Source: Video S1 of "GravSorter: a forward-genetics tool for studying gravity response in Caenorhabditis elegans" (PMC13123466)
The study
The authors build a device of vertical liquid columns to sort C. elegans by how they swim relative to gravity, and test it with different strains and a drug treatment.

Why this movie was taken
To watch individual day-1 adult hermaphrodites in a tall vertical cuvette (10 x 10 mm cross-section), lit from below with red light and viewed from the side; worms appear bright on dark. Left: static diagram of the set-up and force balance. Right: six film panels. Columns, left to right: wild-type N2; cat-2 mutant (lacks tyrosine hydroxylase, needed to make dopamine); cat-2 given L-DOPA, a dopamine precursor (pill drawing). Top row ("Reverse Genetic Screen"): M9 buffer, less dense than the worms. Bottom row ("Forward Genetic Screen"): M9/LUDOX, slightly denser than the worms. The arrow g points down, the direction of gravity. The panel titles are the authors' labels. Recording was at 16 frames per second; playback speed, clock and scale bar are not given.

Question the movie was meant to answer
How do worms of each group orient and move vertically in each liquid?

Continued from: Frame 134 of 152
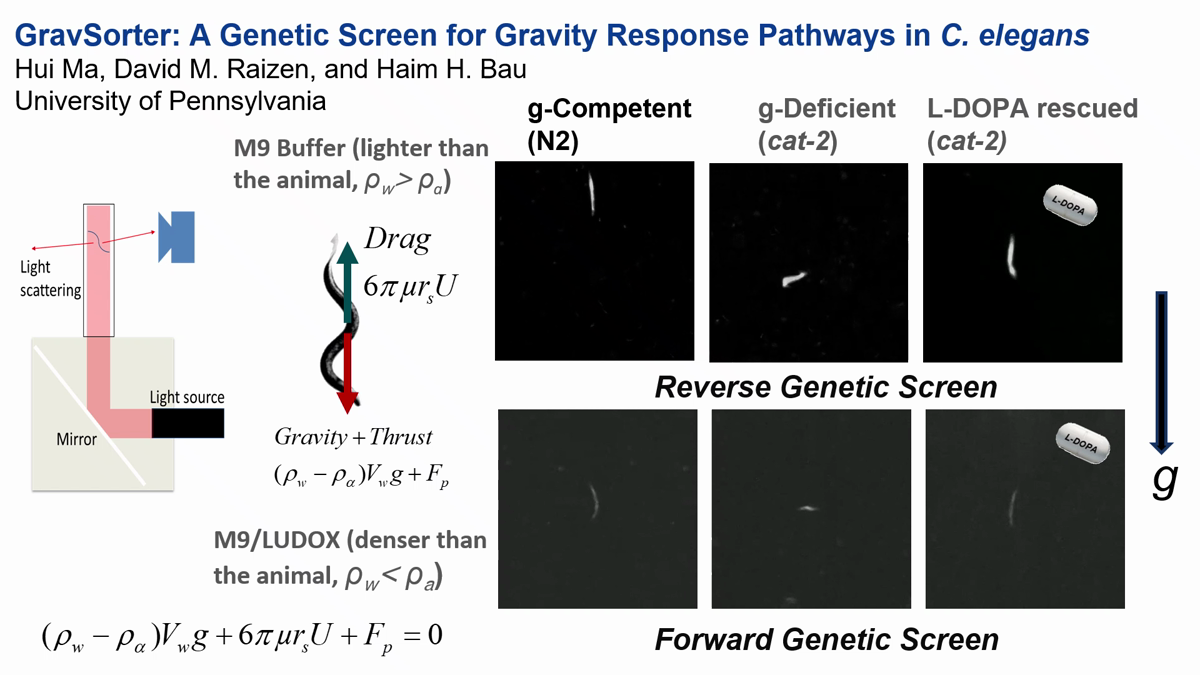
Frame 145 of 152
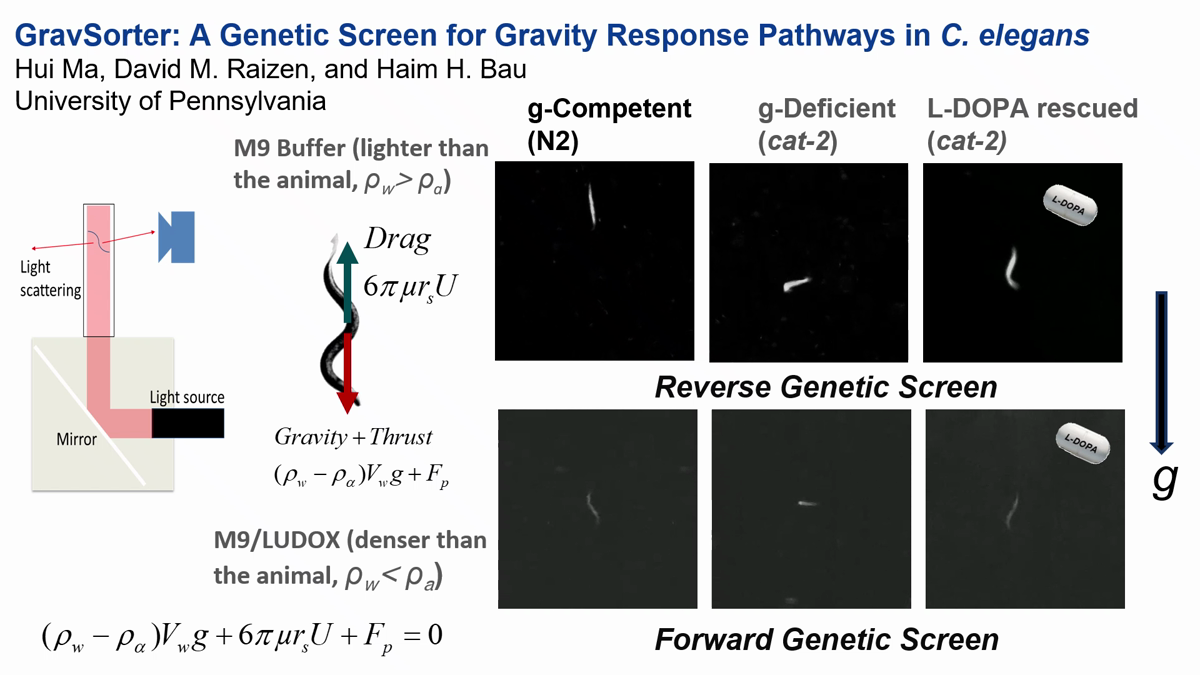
The cat-2 worm in M9 is beating again after its coil, but with much deeper bends than before it. The body folds into a C, then an opposite-facing C forms toward the other end before the body reopens into nearly its starting oblique S. That is about one cycle in 11 or 12 frames, the same stroke time as the vertical worms in M9, so the rhythm persists. Excessive bend depth probably wastes thrust, although shortening toward the camera could exaggerate the folds, and in earlier work cat-2 swimming gaits differed little from wild type (PMC8439010). It sinks slightly, still mostly across gravity, and no longer drifts the way it did before the coil.

The wild-type and L-DOPA-treated worms in M9 both repeat earlier footage, so their descent here is not new evidence.

In LUDOX, the cat-2 worm flattens from an arch to a short line across gravity and rises again, consistent with buoyant lift. The wild-type and treated worms pass through bows into S shapes near vertical, and each gains about a seventh of a body length against buoyancy.

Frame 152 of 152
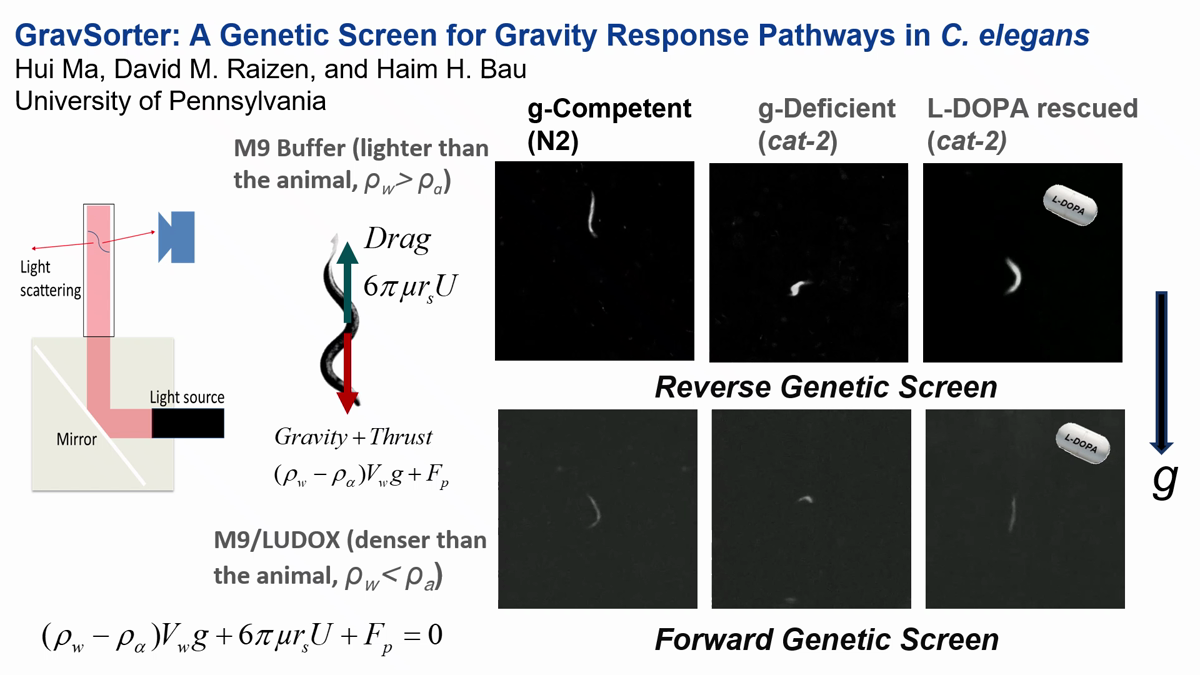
The cat-2 worm in M9 repeats its deep-bending stroke, so low dopamine leaves it a working rhythm but no downward alignment here. One end hooks and the body folds into a hairpin, then reopens into an oblique S with the opposite end curled, still mostly across gravity. Since leaving the coil it has drifted slightly sideways in the opposite direction from before, as expected if the coil reversed its heading. The wild-type and L-DOPA-treated worms in M9 repeat earlier strokes.

In LUDOX, the cat-2 worm goes from a short line into a small arch and rises a little. It ends about one and a half to two body lengths above its low start, consistent with buoyant lift. The wild-type and treated worms reverse curvature near vertical and edge lower. Since the start the wild-type worm has gained about two body lengths in depth and the treated worm about one and a third, almost evenly from stroke to stroke. That is sustained descent against buoyancy, which requires downward thrust.

Overall, L-DOPA's association with vertical alignment and downward progress fits a role for dopamine in orienting swimming. With one animal per panel and unknown starting history, the movie cannot establish rescue.

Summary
C. elegans swims by alternating contraction of opposing body-wall muscles, passing bends along its body. Times are frame numbers. All six worms beat, about 12 frames per stroke in M9 and 18 for the vertical LUDOX worms; if the 16-per-second images play in real time, that is roughly 0.4 and 0.6 s. The wild-type and L-DOPA-treated worms stayed near vertical, with bends starting at the lower end, so they were probably head-down. In M9 both descended about one body length per 40 frames until their clips restarted and replayed earlier footage (treated from 92, wild-type from 134). Both cat-2 worms stayed mostly across gravity. The one in M9 moved about 0.7 body length sideways toward its leading end while sinking more slowly, coiled from about 85 to 120, probably came out facing the other way, then resumed deep bends.

In LUDOX, between 1 and 152, the wild-type worm descended about two body lengths and the treated worm about one and a third, gaining depth on every stroke, while the cat-2 worm rose at least one and a half. Known pharmacology suggests that L-DOPA acts by restoring dopamine, which the movie does not measure.

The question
In M9, all three worms descend: wild-type and L-DOPA-treated near vertical and at similar rates, cat-2 across gravity and at about 0.6 of that rate while swimming (1, 41, 74). Weight contributes to every descent; the coiled cat-2 worm fell almost as fast as wild type swam (92, 112). LUDOX separates them better: wild-type and treated worms stay near vertical and move down against buoyancy, so they must generate downward thrust, while cat-2 lies mostly across gravity and rises (1, 41, 74, 112, 152).

The movie answers clearly for these six animals but only partly for the groups. There is one worm per panel, starting orientations are unknown, and no worm is seen turning from horizontal to vertical. It supports rescue by L-DOPA without establishing it; earlier work found that cat-2 mutants fail to align with gravity and that dopamine restores alignment (PMC8439010).

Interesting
1. The cat-2 worm in M9 coils for about 35 frames, roughly three strokes, and its leading end emerges on the opposite side, so the coil may be a turn that changes horizontal heading. The LUDOX one folds briefly near 45. Low dopamine might prolong deep turns. Low confidence, since swimming worms are known to curl at times (PMC4102393). Test: score coils and headings blind in many wild-type, cat-2 and treated worms.

2. The wild-type and treated worms keep the same, probably head-down, posture in both liquids, although passive drift reverses. Earlier work argues against uneven body density, because paralysed worms did not align, and against passive drift, because wild-type worms turn downward in denser liquid too (PMC8439010). Active steering therefore fits best, with moderate confidence. Test: release treated and untreated cat-2 worms horizontally in both liquids and follow the turn.

3. The treated worm matches wild-type descent in M9 but descends about a third less in LUDOX, at the same stroke rate. Its thrust may be weaker, or its body density or the liquid may differ. Low confidence, with single animals. Test: measure density, bend depth and speed across L-DOPA doses, including treated wild-type worms.

